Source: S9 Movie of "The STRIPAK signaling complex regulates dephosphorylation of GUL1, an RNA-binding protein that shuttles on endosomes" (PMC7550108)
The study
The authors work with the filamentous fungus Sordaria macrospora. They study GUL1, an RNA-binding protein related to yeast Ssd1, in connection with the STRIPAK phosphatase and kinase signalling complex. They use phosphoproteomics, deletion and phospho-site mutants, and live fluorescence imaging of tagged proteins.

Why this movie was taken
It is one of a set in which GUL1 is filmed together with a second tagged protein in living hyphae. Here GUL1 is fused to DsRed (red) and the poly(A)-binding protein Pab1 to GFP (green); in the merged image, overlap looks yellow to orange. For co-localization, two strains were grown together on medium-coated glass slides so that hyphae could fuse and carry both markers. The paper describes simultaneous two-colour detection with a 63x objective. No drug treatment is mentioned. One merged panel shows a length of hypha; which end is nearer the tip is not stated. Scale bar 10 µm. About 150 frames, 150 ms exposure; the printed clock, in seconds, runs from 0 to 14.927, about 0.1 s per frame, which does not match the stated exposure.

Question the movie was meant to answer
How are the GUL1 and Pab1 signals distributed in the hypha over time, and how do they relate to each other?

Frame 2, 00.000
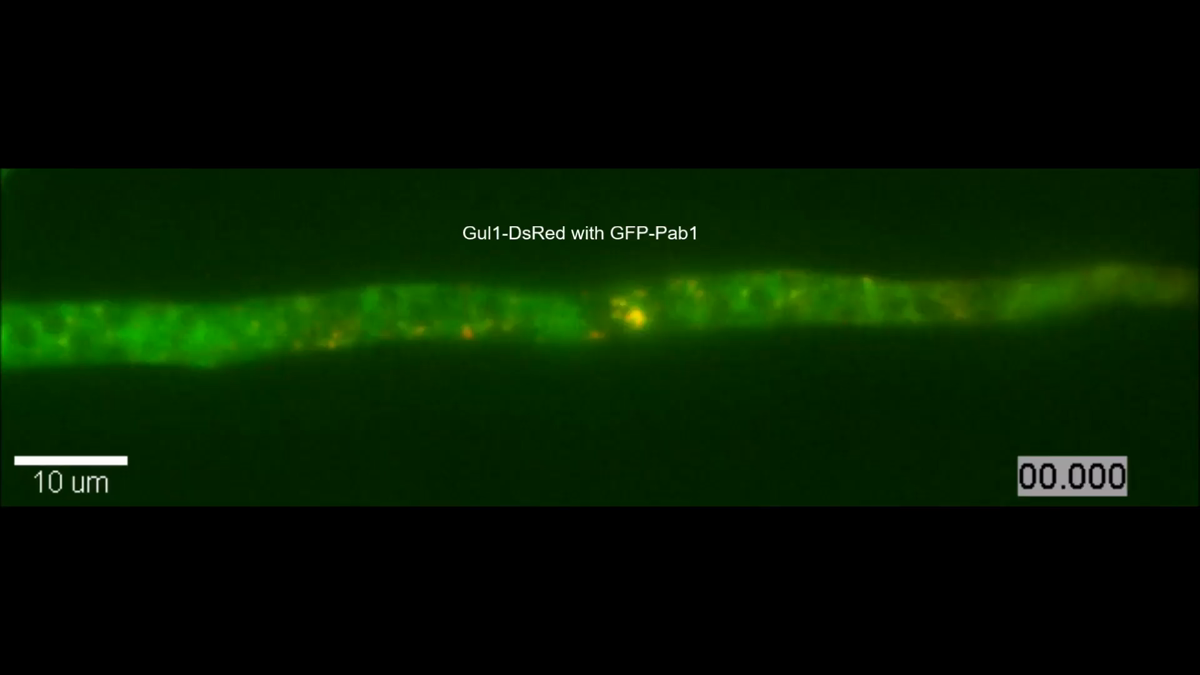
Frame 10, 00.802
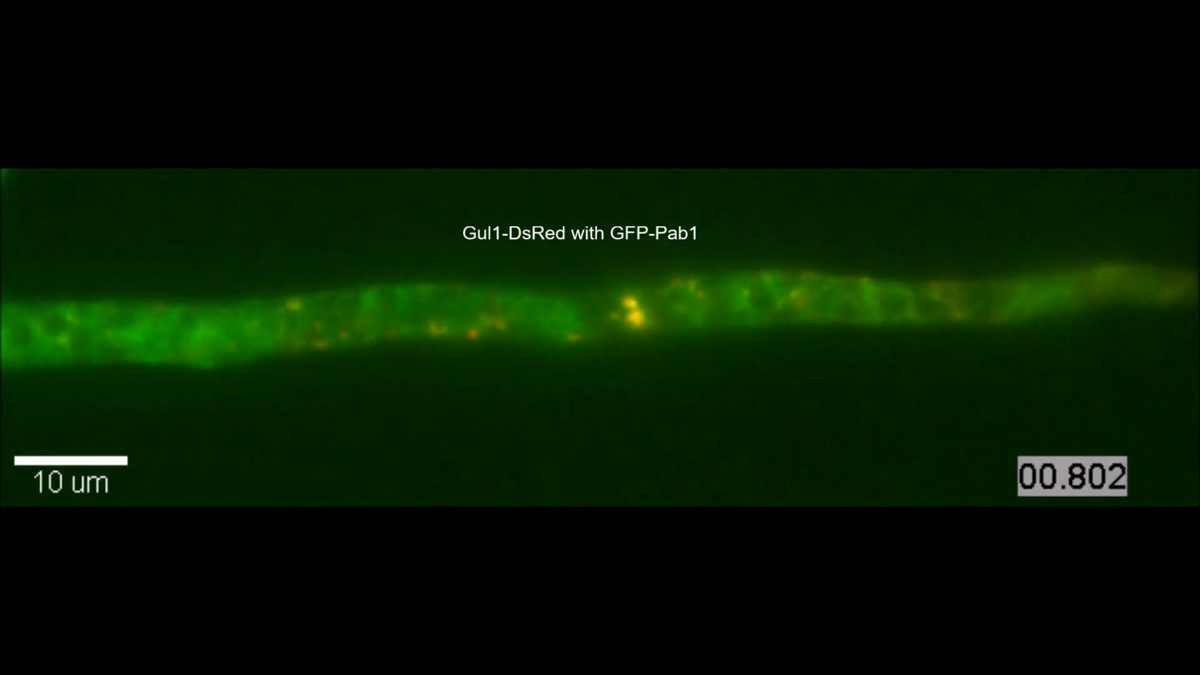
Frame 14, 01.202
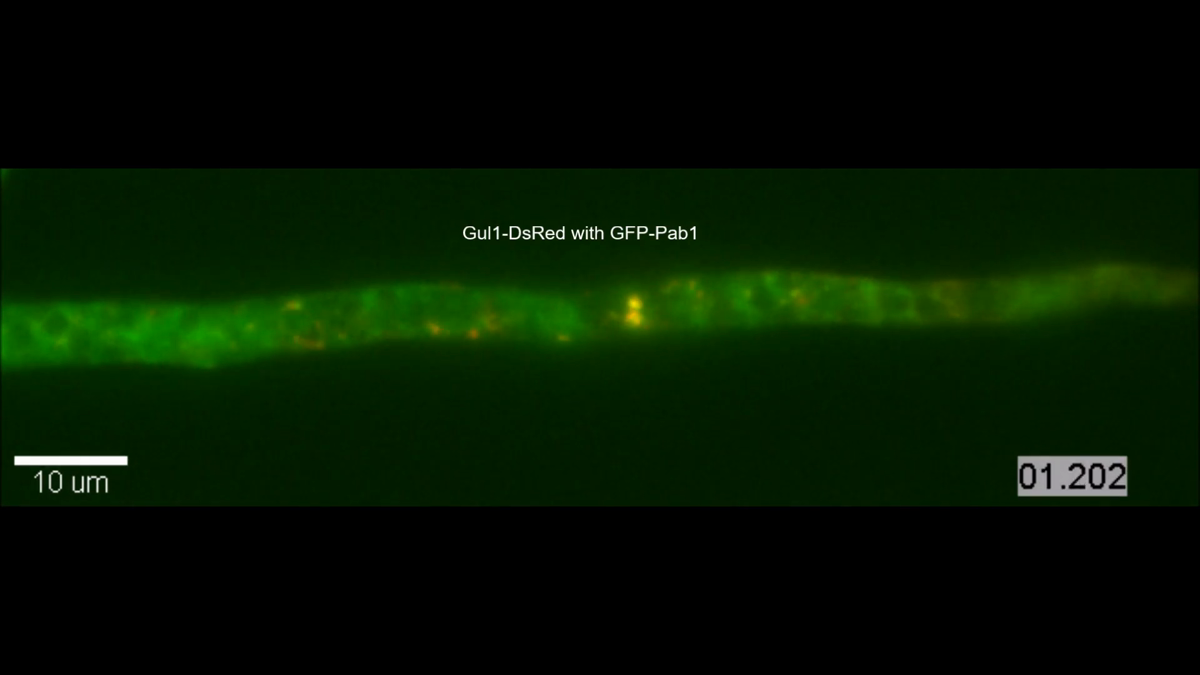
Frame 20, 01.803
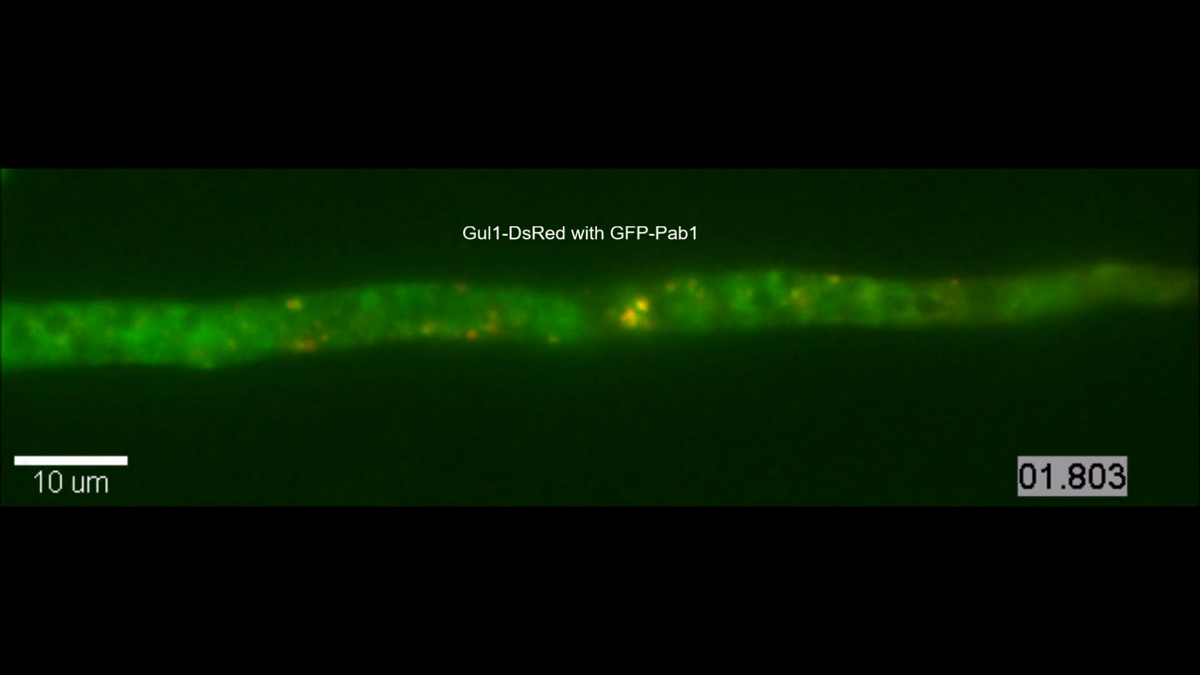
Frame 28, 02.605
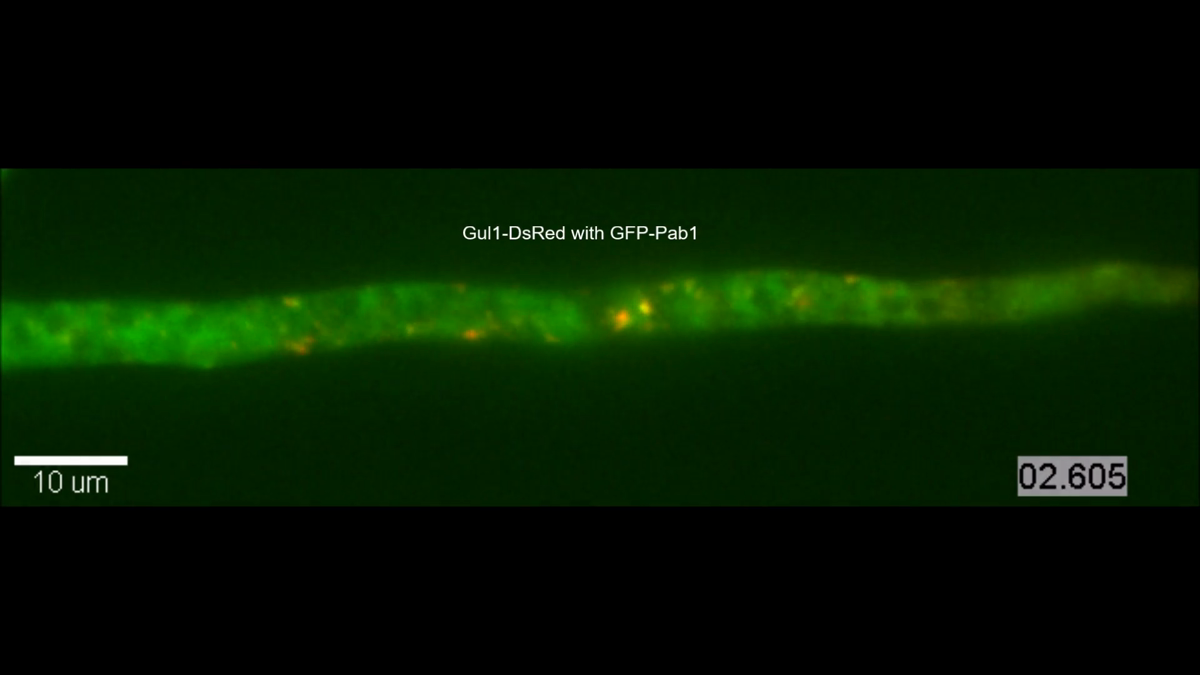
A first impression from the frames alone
A possible round trip: a GUL1-rich particle leaves the gap, stops in Pab1-rich cytoplasm, and a mixed spot returns from the same place to join the mass. The close-ups show the edge GUL1 particle leaving the gap at 0 s, covering roughly 4 µm by about 1.8 s and stopping under the Pab1-rich cytoplasm for about 1 s. By 3.2 to 3.8 s the same place holds a small group with clear Pab1 signal. From about 3.4 to 4.9 s a mixed spot leaves that group, runs back into the gap and touches the GUL1-dominated body. The notes describe the outward run and the later meeting separately but do not link them. If it is one carrier, GUL1 may have travelled to Pab1-rich cytoplasm, met Pab1-bearing material there and returned with it, like a pick-up trip. This is inference: the returning spot may be another particle that was already there, and diffuse Pab1 could add apparent mixing.

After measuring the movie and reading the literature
The particle parked; two other spots passed it
In this one fungal thread a red GUL1 particle moves about 4 micrometres and parks without returning, while two other spots that also carry Pab1 signal come past it and settle against a larger GUL1-rich body, so the proposed pick-up trip is not supported.

The first reader proposed that one GUL1 particle leaves the Pab1-poor gap, stops in Pab1-rich cytoplasm, and comes back carrying Pab1. The decisive test is whether the outgoing particle is still parked when the return run happens. It is. Two tests cannot be run: photoconversion of the particle, and a single-label bleed-through control.

The outgoing run is real: 3.8 µm along the lower edge in frames 2-20, at about 2.4 then 1.7 µm/s, followed by a stop. The parked particle then keeps its own red peak in 29 of 29 frames, 20-48. By the end of that time 2 of 2 runners are in the gap.

Both runners are other spots. In frames 30-46 the first has its own peak in 17 of 17 frames in each channel; in frames 37-47 the second has 11 of 11. Earlier, both lie on the far side of the parked particle and already move right. The early path of the second is firm against shifted paths (red p=0.003); that of the first is marginal in red (p=0.09, or 0.04 with tracked spots masked) but clear in green. They pass 0.94 and 0.85 µm away, resolved but overlapping in blur.

They then touch the GUL1-rich body, which itself drifts left. The runner and the body stay two peaks in sampled frames to about 72, so contact is seen and fusion is not.

The colours do not show loading. The outgoing particle gains relative green simply on entering Pab1-rich cytoplasm, before any runner arrives, and the runners lose it in the gap. The runners are somewhat greener than the outgoing particle at the same place, as separate mixed carriers would be.

Some measurements leave room for doubt. The first runner's red rises about fourfold as it passes, more than the gain change; the second does much the same, starting before it arrives. The parked particle later becomes two spots. A small exchange in passing is therefore not excluded, but it is untested.

The best reading, for this one event in one hypha, is ordinary two-way traffic. Microtubules and endosomes as the machinery are inferred from the paper. It reports about 91% GUL1/Pab1 co-localization in moving units, and Fig 8A appears by eye to plot a later stretch of this movie, with crossing and parting tracks. Ustilago Pab1 is known to move both ways over a diffuse background. Nothing new is left beyond the description.

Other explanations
1. One carrier making a round trip and returning with Pab1. For: same place and close timing in sampled frames. Against: A parked in 29 of 29 frames while 2 of 2 runners are elsewhere. About 1%. 
2. B is a fragment of A, or A and a runner exchange material in passing. For: overlap in blur at 0.85-0.94 µm (valley 0.55-0.7 of peak); A later two spots; B's red rises about fourfold after passing A (17 to 74, frames 30-42), more than the global gain change of about 1.5. Against: B has its own peak left of A in frames 24-27; C, which is brighter early, shows a similar rise, beginning before it reaches A (14 to 40, frames 34-40); A/static-spot ratio shows no lasting drop (2.45 at frame 32; 2.81-3.0 at 38-44, but 1.61 at 47 when the reference jumps). Focus change as the runners approach the edge could also give the rise. About 6%. 
3. Apparent mixing from diffuse Pab1, focus or crosstalk. For: G/R depends on position for all 3 spots; no bleed-through control. Against as a full account: own green peaks in 17 of 17 and 11 of 11 frames. It shapes the colours but does not create the tracks; about 1%. 
4. Display or splice artefact. Red gain drifts in the window and jumps near frame 86, but frame-to-frame correlation stays at or above 0.91; below 1%.

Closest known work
Nearest: PMC7550108 (source, opened). Same: this movie, co-moving GUL1 and Pab1, two-way crossing tracks in Fig 8A. Different: no single-particle account of frames 2-51. What is left as new is only the description of one parked spot being passed by two others, which is not a finding. 
PMC4466420 (opened): Ustilago Pab1-GFP moves bidirectionally with high background from non-transported mRNA; Pab1 is on Rab5a endosomes; no GUL1, no pick-up event. 
PMC10512220 (opened): Neurospora GUL-1 pulls down PAB-1, and cites earlier microtubule-dependent GUL-1 trafficking; no two-colour tracking. 
PMC10662051 (abstract only): vesicles with opposing motors run, pause and reverse without regulators. 
PMC4148197 (abstract only): bidirectional early endosome motility in fungal hyphae.

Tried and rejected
- Single-carrier link: rejected by every-frame tracks and own-peak counts. 
- Sequential-channel lag: green-red offset mostly within 1-2 px, no clear sign change with direction; not a main cause. 
- Handover as a step in A's red: follows the global gain; the reference spots are noisy, so inconclusive for small transfers. 
- Fusion with the body: not supported; two peaks persist in sampled frames 51-72. 
- Crosstalk floor from S7 and S8: not valid, since they carry other GFP fusions. 
- S6/S7 identity by correlation: 0.53 without scale matching, inconclusive.

